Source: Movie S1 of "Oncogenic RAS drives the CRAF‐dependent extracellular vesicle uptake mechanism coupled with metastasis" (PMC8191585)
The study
The authors ask how oncogenic RAS affects the way cells take up extracellular vesicles (EVs), comparing rat intestinal epithelial cells (IEC18) with RAS3 cells, the same line carrying mutant human HRAS (V12).

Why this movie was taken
It extends a live-imaging experiment on EVs in RAS3 cells. Cells were given EVs labelled with PKH26, a lipophilic membrane dye, for 18 h (1 × 10^10 particles/ml), then filmed on a spinning disk confocal microscope (63× objective, 37°C, 5% CO2). Red is the PKH26 EV label; the grey image appears to be transmitted light. Single panel, with one cell in the centre and parts of others at the edges. Methods give one image every 5 s for up to 5 min; the file has 60 frames and no printed clock. Scale bar 10 µm.

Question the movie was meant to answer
Where are the labelled EVs relative to the cell, and do they change position over a few minutes, and if so how?

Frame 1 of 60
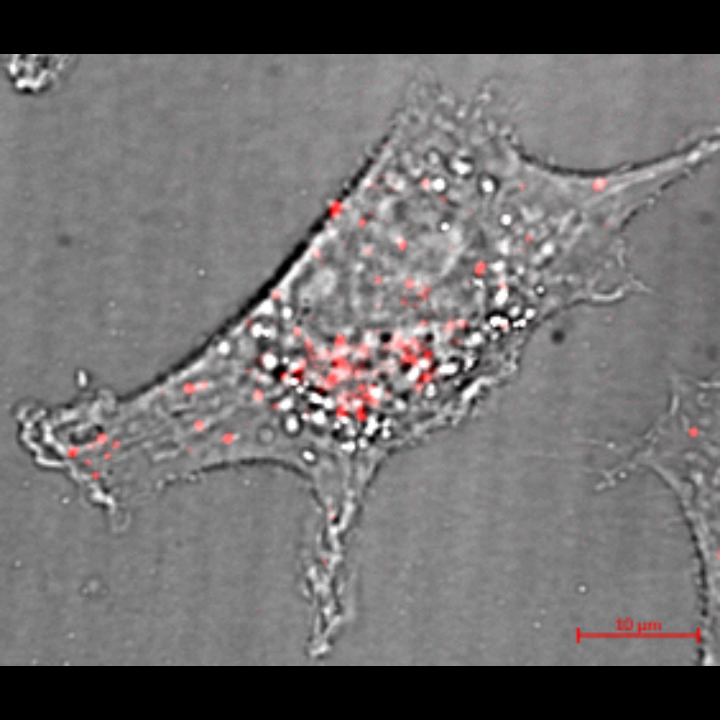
This RAS3 cell, an intestinal epithelial cell driven by mutant HRAS, has had 18 h to take up EVs, and most of the PKH26 label now sits in a crowded pool beside the nucleus. In mammalian cells generally, EVs bind the surface, enter by endocytosis or macropinocytosis, and travel in endosomes along microtubules; dynein carries maturing endosomes toward the centrosome, where late endosomes and lysosomes gather, while kinesins carry some outward. The dense patch against one side of the smooth, organelle-poor nuclear area fits that destination, although no organelle marker confirms it. Around and among it lie refractile granules, probably lipid droplets or other vesicles, many without label.

Separate puncta occupy the broad protrusion and thin processes, and one lies right at the cell margin, so it could be bound outside or just internalised. Those over the nucleus are probably in cytoplasm above or below it. The spread-out shape and ruffled protrusion tip suggest active actin, a possible site of macropinocytosis.

PKH26 marks lipid, so after 18 h puncta may be EVs, dye passed to host membranes, or dye aggregates. The movie tests whether these carriers stay put, jiggle, or move directionally; one frame cannot tell.

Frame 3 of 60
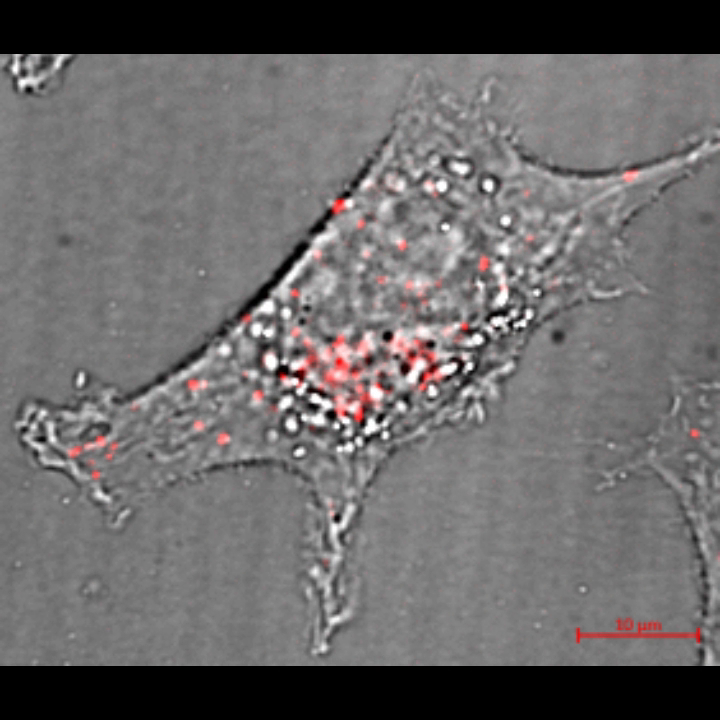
The cell is carrying some PKH26-labelled cargo over micrometre distances while most of the pool stays beside the nucleus. In the thin process, one bright punctum travels about 2.6 µm outward along the process axis, covering most of that distance in the first step and then slowing. If frames are 5 s apart, its average speed is roughly 0.25 µm/s. This aligned run is more than local jiggling and suits motor-driven transport, probably by kinesin if the microtubule plus ends point outward there, as is common in other cells. A fainter punctum near the long cell margin shifts about 1.5 µm inward toward the nucleus, so traffic probably runs both ways.

Several puncta in the broad protrusion barely move, and the one at the margin stays within about half a micrometre, as expected for tethered or confined carriers. Ruffles along the margin beside the pool change shape, supporting active actin there, but no uptake event is visible.

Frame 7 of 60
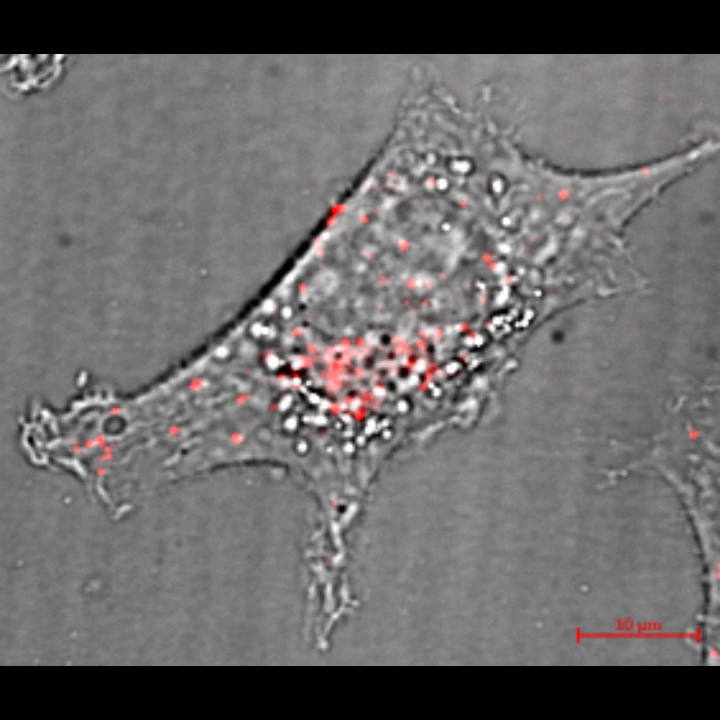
The cell's carriers are pausing, parting and switching direction, as expected when opposing motors act on the same endosomes. In the thin process, the PKH26 spot that had run outward stalls, then resolves into two. The brighter one runs about 6 µm back toward the cell body, speeding up to roughly 0.6 µm/s if frames are 5 s apart, while the fainter one creeps about 1 µm outward and stops. An endosome may have divided, or two overlapping carriers separated. The inward run suits dynein.

In the broad protrusion, one punctum moves about 2 µm toward the tip then halts, and another steps about 1 µm toward the nucleus, so not all the carriers there are tethered. The pool beside the nucleus shuffles locally but stays put.

Behind the ruffled tip, a dark hollow becomes a distinct round, unlabelled vacuole about 1.6 µm wide. It could be a macropinosome, which RAS promotes in other cells, though its closure is not resolved.

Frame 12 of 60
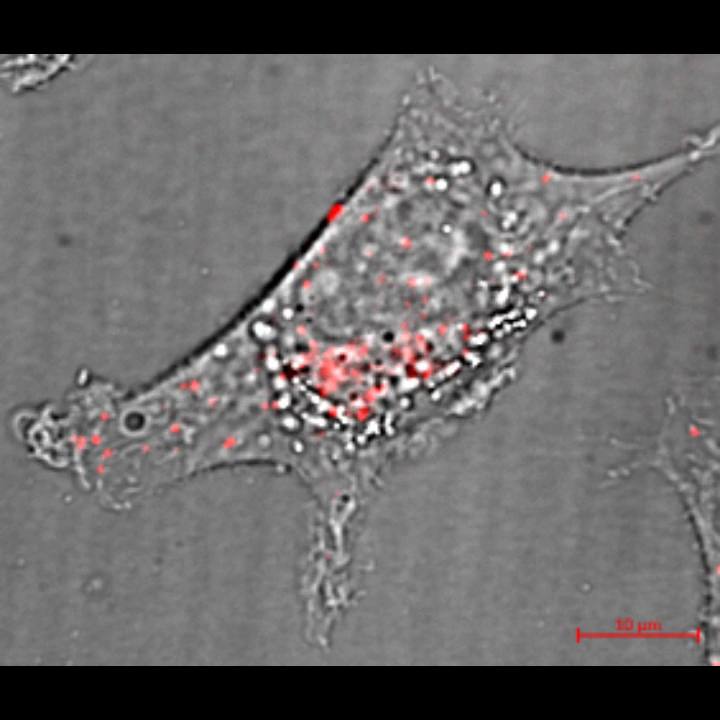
The cell is drawing the unlabelled vacuole inward from the ruffled tip while its PKH26-labelled carriers keep making short runs both ways. The vacuole stays round and shifts about 1.5 µm toward the nucleus at a fairly steady pace, roughly 0.06 µm/s if frames are 5 s apart. That supports, but does not prove, a macropinosome, since these move inward with actin flow and then dynein in other cells. It carries no detectable PKH26, so it is not visibly bringing in EVs.

In the thin process, what appears to be one punctum runs about 2 µm outward, reverses within one frame interval, returns more than 3 µm toward the cell body and then stops. Such a switch suits opposing motors on one endosome. The spot farther out barely moves.

The pool beside the nucleus only reshuffles, and the bright margin spot stays put, while ruffles beside the pool and at the tip keep remodelling.

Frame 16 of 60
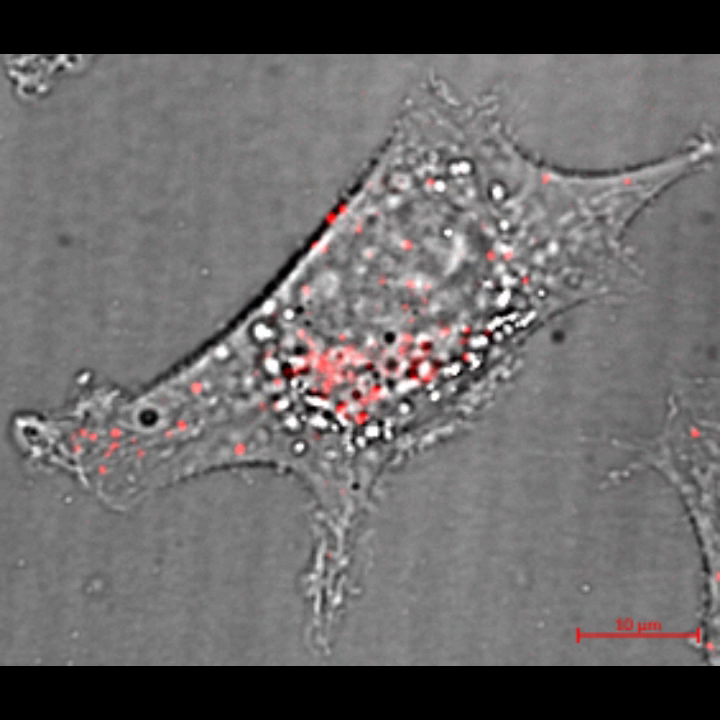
The cell keeps moving vesicles inward from its periphery, with and without PKH26 label. The unlabelled vacuole behind the ruffled tip moves another 1.1 µm or so toward the nucleus at its earlier slow pace. A small dark vesicle at the base of the lower process also shifts about 1.3 µm into the cell body. Two labelled puncta in the broad protrusion drift 0.5 to 1 µm the same way. Actin or cytoplasmic flow could carry several of these together, with dynein contributing, but nearby puncta that hardly move argue against uniform flow.

At the long margin, the bright signal noted earlier as one spot resolves into two about 1.2 µm apart, so it probably held two neighbouring EV clusters or carriers; fission is possible. A fainter punctum appears to slide about 2 µm along that edge toward them, mostly in the first step, as on a cortical track. Neither visibly enters the cell.

The pool beside the nucleus still only reshuffles.

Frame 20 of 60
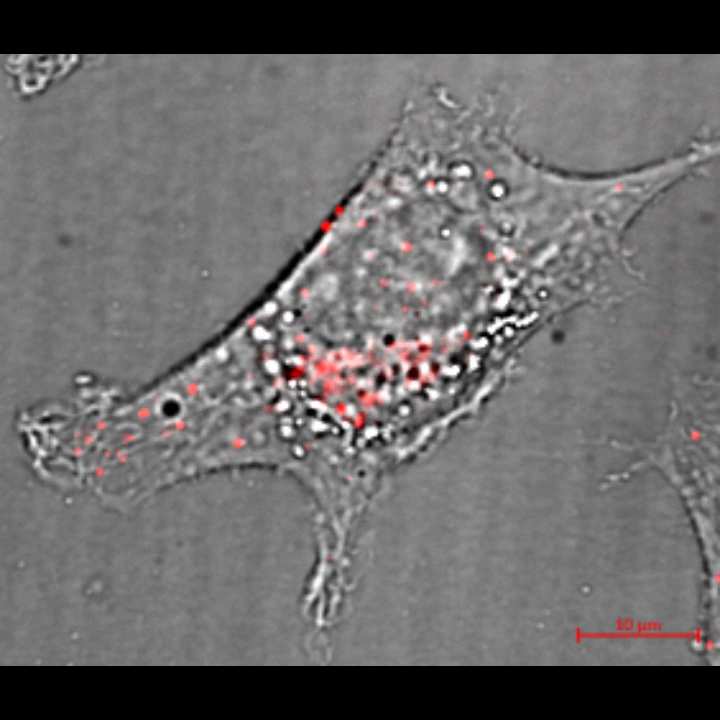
The cell sends one carrier quickly inward from the thin process while its unlabelled vacuole continues to travel slowly. A PKH26 punctum at the base of that process runs about 5 µm into the cell body, over half of it in a single step (about 0.6 µm/s if frames are 5 s apart), then stops among granules near the nucleus. This suits dynein, and it shows a labelled carrier leaving a process for the nuclear region. The punctum farther out moves about 1.4 µm outward, then 2 µm back.

The vacuole advances about 1.9 µm, somewhat faster than before but slowing by the end. A labelled punctum behind it moves about 2.7 µm the same way, then halts. Two others nearby hardly move, so bulk flow alone is unlikely.

At the long margin, one bright spot slides about 0.9 µm away from its partner and stops, supporting two separate objects; entry is not seen. The ruffle beside the pool gathers into a continuous ridge, probably by actin remodelling, while the pool only reshuffles.

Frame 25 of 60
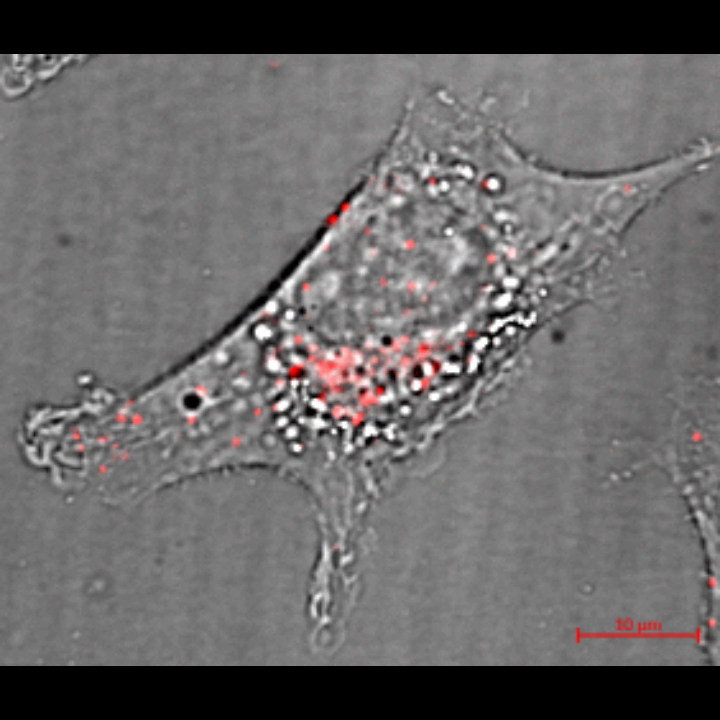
The cell keeps its unlabelled vacuole on a slow inward path while labelled carriers still make stop-and-go runs. The vacuole advances about 1.8 µm at a near-constant 0.07 µm/s, if frames are 5 s apart, so the earlier slowing was only brief. Two PKH26 puncta now sit close beside it, and the one ahead has been partly overtaken. This could be endosomes docking on a macropinosome or simply shared tracks; the vacuole gains no visible label.

In the thin process toward the neighbour, one punctum runs about 2.6 µm outward, mostly in one step, then returns about 2 µm, another reversal that suits opposing motors. Near the tip, one signal resolves into two.

Both bright margin spots slide together about 0.7 µm along the edge, as if carried by the same membrane or cortex; neither visibly enters. The tip ruffle curls into thicker folds and the ridge beside the pool breaks up and spreads, probably through actin turnover, while the pool stays put.

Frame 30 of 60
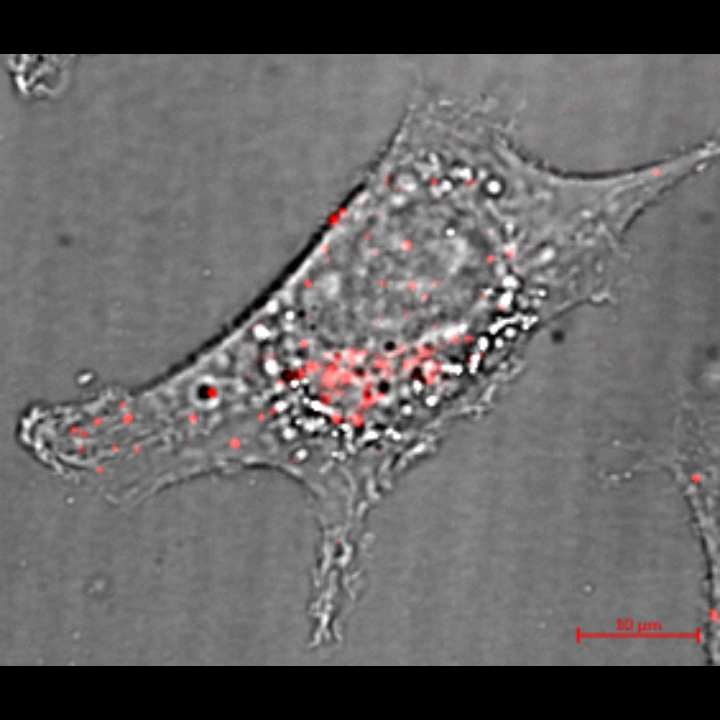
The cell is now moving its vacuole and a PKH26-labelled carrier together, which favours contact between them over merely shared tracks. The vacuole advances about 1.3 µm toward the nucleus, roughly 0.05 µm/s if frames are 5 s apart. One punctum stays beside it throughout, shifts to its leading side and finally overlaps its rim. An endosome may be docking on a macropinosome, a step before fusion in other cells, but label does not spread around the rim, so fusion is not shown. Overlap at different depths remains possible.

In the thin process toward the neighbour, one punctum steps outward, pauses, then runs on, covering about 2.8 µm, as expected for intermittent kinesin transport. The neighbour also moves a punctum about 3.4 µm along its edge.

The margin pair closes by about 0.5 µm, so the two spots are not rigidly linked; neither visibly enters. In the lower process, a small dark vesicle becomes distinct beside faint label; it may have formed there or come into focus. The pool stays put.

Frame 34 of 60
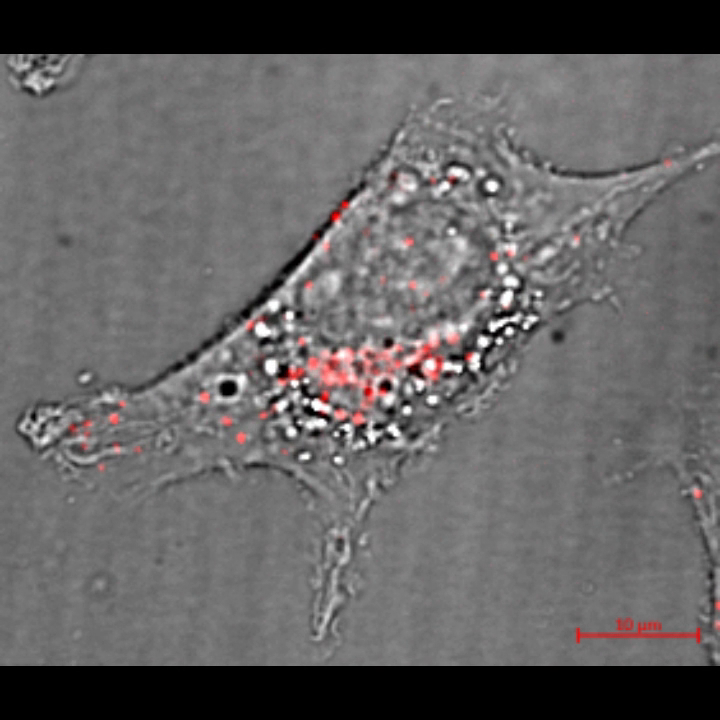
The cell's vacuole now leaves the PKH26-labelled carrier behind, so they were probably passing rather than stably docked, which weakens my earlier reading. The vacuole advances nearly 2 µm toward the nucleus, slowly at first and then at about 0.1 µm/s if frames are 5 s apart. The punctum hardly moves while the vacuole slides past it, then drops back about half a micrometre. They end about 2 µm apart, with no label left on the vacuole, so there is no sign of fusion. Brief contact, or crossing at different depths, remains possible.

Another punctum nearby waits, runs about 2.7 µm inward in two main steps and halts. This fits intermittent dynein transport, while the slower vacuole may face more drag or share its path with actin flow.

At the long margin, a third, dimmer spot separates from the bright pair and slides more than 1 µm along the edge. It may be the faint punctum that approached earlier, or a fragment; entry is not seen. The pool stays put.

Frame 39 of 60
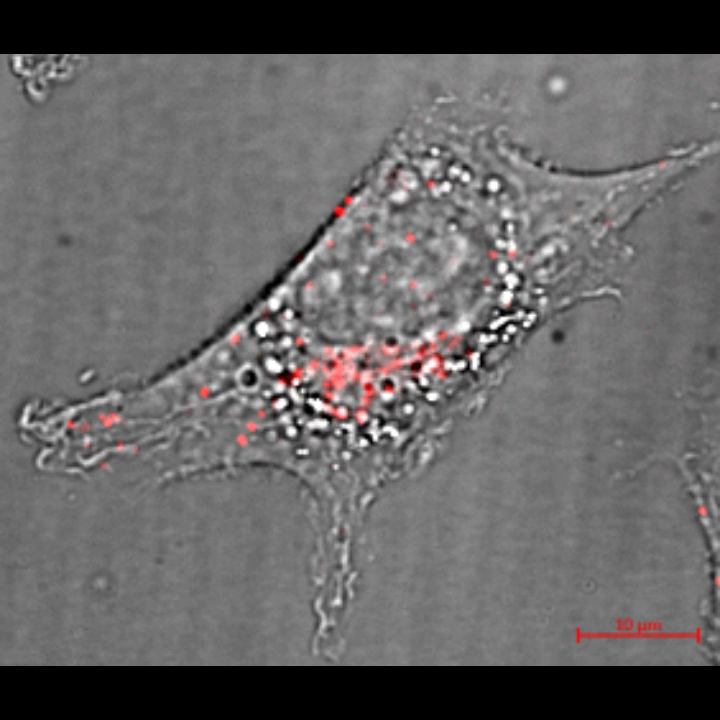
The cell has delivered its unlabelled vacuole to the edge of the granule-rich region beside the nucleus. It advances another 1.8 µm or so at about 0.07 µm/s, if frames are 5 s apart, still without PKH26 label. This inward path fits a maturing macropinosome, but its smaller-looking core is not safe evidence of shrinkage, because focus probably shifts too. Long fibres stand out in the protrusion, one of them lined up with the vacuole. They could be cytoskeletal bundles serving as tracks, or membrane folds.

Labelled carriers keep working independently. Behind the vacuole, one punctum slips back about 1.2 µm toward the tip, then turns and runs about 3 µm inward at roughly 0.2 µm/s past a near-stationary neighbour. Such a turn suits opposing motors on one carrier, with dynein winning in the end. Toward the neighbouring cell, a faint punctum appears to move about 2.8 µm outward.

At the long margin, the dim spot slides nearly 3 µm farther from the bright pair in two steps, then stops and fades. It may follow a cortical track, but fading could mean leaving focus, so entry is not shown. The pool only reshuffles.

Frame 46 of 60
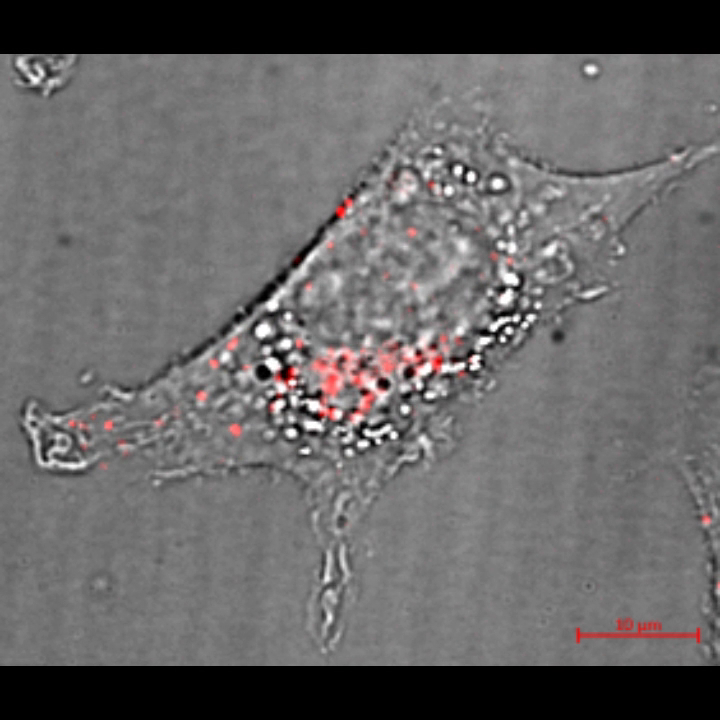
The cell's vacuole slows as it enters the granule-rich zone beside the nucleus, while labelled carriers also travel outward from there. The vacuole advances only about 1.2 µm, roughly 0.035 µm/s if frames are 5 s apart, probably because crowded organelles add drag. It still lacks clear PKH26 label, and it now lies about 0.7 µm from a dark, label-marked organelle at the edge of the pool.

One punctum emerges from the granules near the long margin and moves about 3.7 µm outward, fastest in its last step (near 0.4 µm/s), behind another that covers about 2.6 µm. This suits kinesin, and shows that carriers near the nucleus can leave again. In the protrusion, a punctum leaves a cluster and runs about 3.6 µm inward. Two others merge, partly separate and merge again into one unresolved spot, through docking, fusion or overlap.

The tip ruffle curls into a nearly closed loop, a possible macropinocytic cup, without visible closure. The long fibres look shorter and fainter but have not gone, so they may be cytoskeletal bundles or membrane folds that change with focus. The margin pair stays outside or at the edge.

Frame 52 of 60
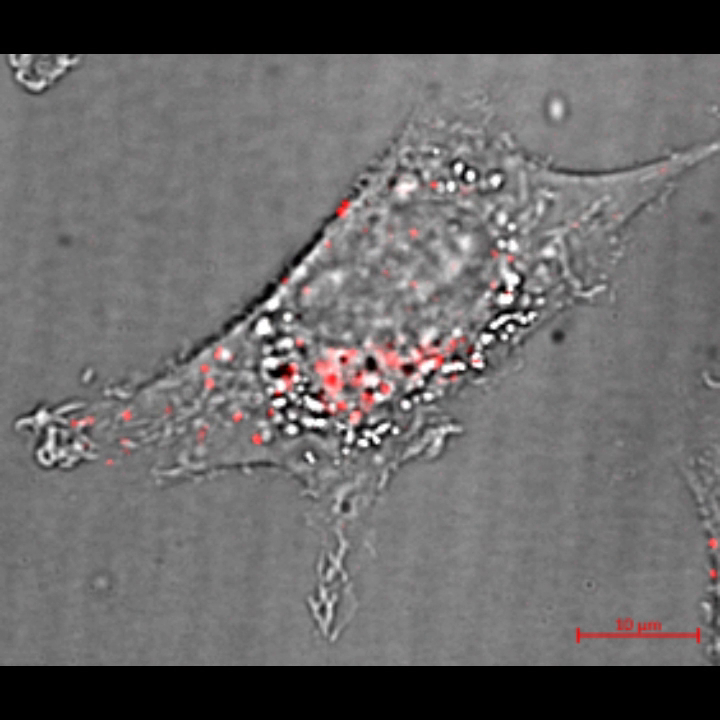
The cell brings its vacuole into contact with a dark, PKH26-marked organelle at the edge of the pool. The vacuole covers the last 0.7 µm or so in two frames, and the two dark cores then form one elongated body with label on the side facing the pool. The vacuole's half fades for a frame and returns, probably through focus. This could be docking or the start of fusion; in other cells, maturing macropinosomes acquire late endosomal and lysosomal components [PMC6304737]. One organelle lying over the other is also possible.

Meetings between small carriers are brief. In the broad protrusion, the single spot formed by two converging puncta resolves into two within about two frames. They end about 2.4 µm apart, one having moved nearly 2 µm toward the granules, which favours brief docking or overlap.

At the long margin, the dim spot brightens and slides another 2 µm or so along the edge, over half of it in one step, so its earlier fading was not evidence of entry. The bright pair holds position.

The tip's curled loop collapses into spiky folds that include a small ring with a dark centre, perhaps a closing cup or folded membrane. The dark vesicle in the lower process moves about 1.3 µm toward the cell body.

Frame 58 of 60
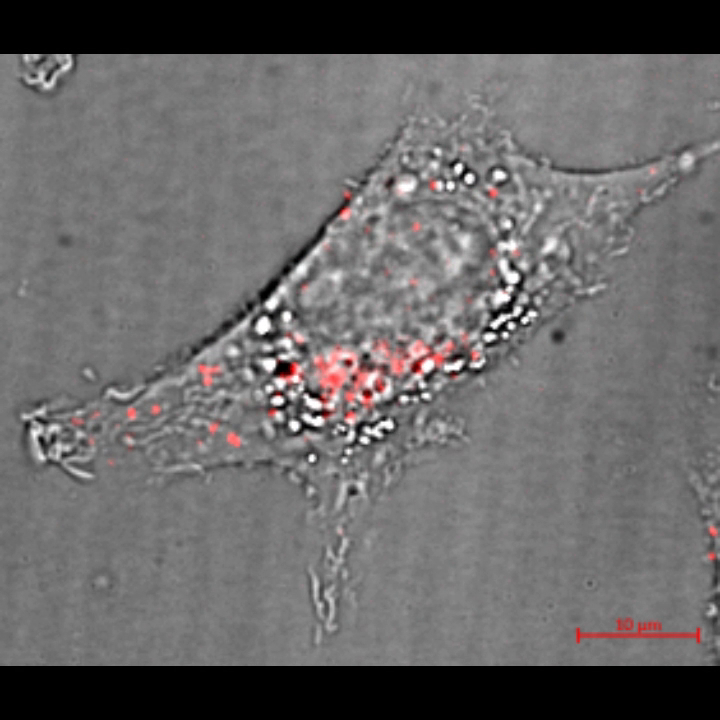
The cell now has one rounder dark body where the vacuole met the labelled organelle. It is elongated at first, then becomes a single round core about 1.4 µm wide, with PKH26 along the side facing the pool. Rounding up suits fusion, but one organelle may instead have slid over the other or left focus, and label does not visibly spread around the rim.

Carriers nearby keep switching direction. At the base of the broad protrusion, one punctum moves about 1.3 µm toward the granules, then reverses and runs about 3 µm back in three steps (near 0.2 µm/s if frames are 5 s apart), ending against another. Its turn suits opposing motors. Nearby, a punctum beside a refractile granule parts from it and joins two others, so it was probably not label within that granule.

At the long margin, the bright pair separates to about 1.5 µm, with one spot seeming to sit just outside the edge, which favours surface attachment. A faint spot appears about 1.7 µm beyond the dim spot's last position, just inside the edge, and is then lost. It could be the same carrier entering or a different one.

Behind the tip ruffle, pale round hollows appear, possibly new macropinosomes, though no closure is seen. The dark vesicle in the lower process moves about 1.4 µm inward.

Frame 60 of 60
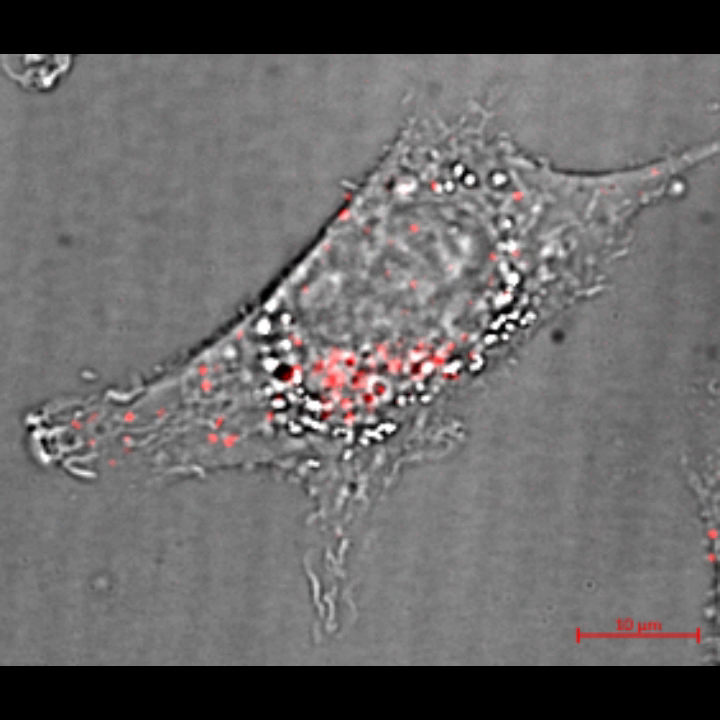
The cell ends the movie still moving carriers both ways around a stable store. Near the nuclear edge, one PKH26 punctum runs about 2 µm toward the process facing the neighbour in two successive steps, roughly 0.2 µm/s if frames are 5 s apart, which suits kinesin. In the broad protrusion, the punctum that had run up against another is again separate, about 1.5 µm away, so that contact was probably brief docking or overlap. The tight cluster nearby loosens from three spots to two, and a faint punctum appears nearer the long margin. It may be the third, though the link is uncertain.

The dark body formed where the vacuole met the labelled organelle stays in place, still with label on the side facing the pool, so this association outlasts those between small carriers. At the tip, a round hollow persists within the folded ruffle and a smaller one behind it drifts slightly inward. They resemble young macropinosomes, but neither is followed long enough to say.

Overall, the movie shows a persistent pool beside the nucleus and peripheral carriers that pause, run and reverse, consistent with microtubule-based endosomal traffic, and a vacuole that travels from the tip to a labelled organelle. It does not show EV entry, proven fusion or the fate of cargo, and PKH26 cannot prove each spot is still an EV.

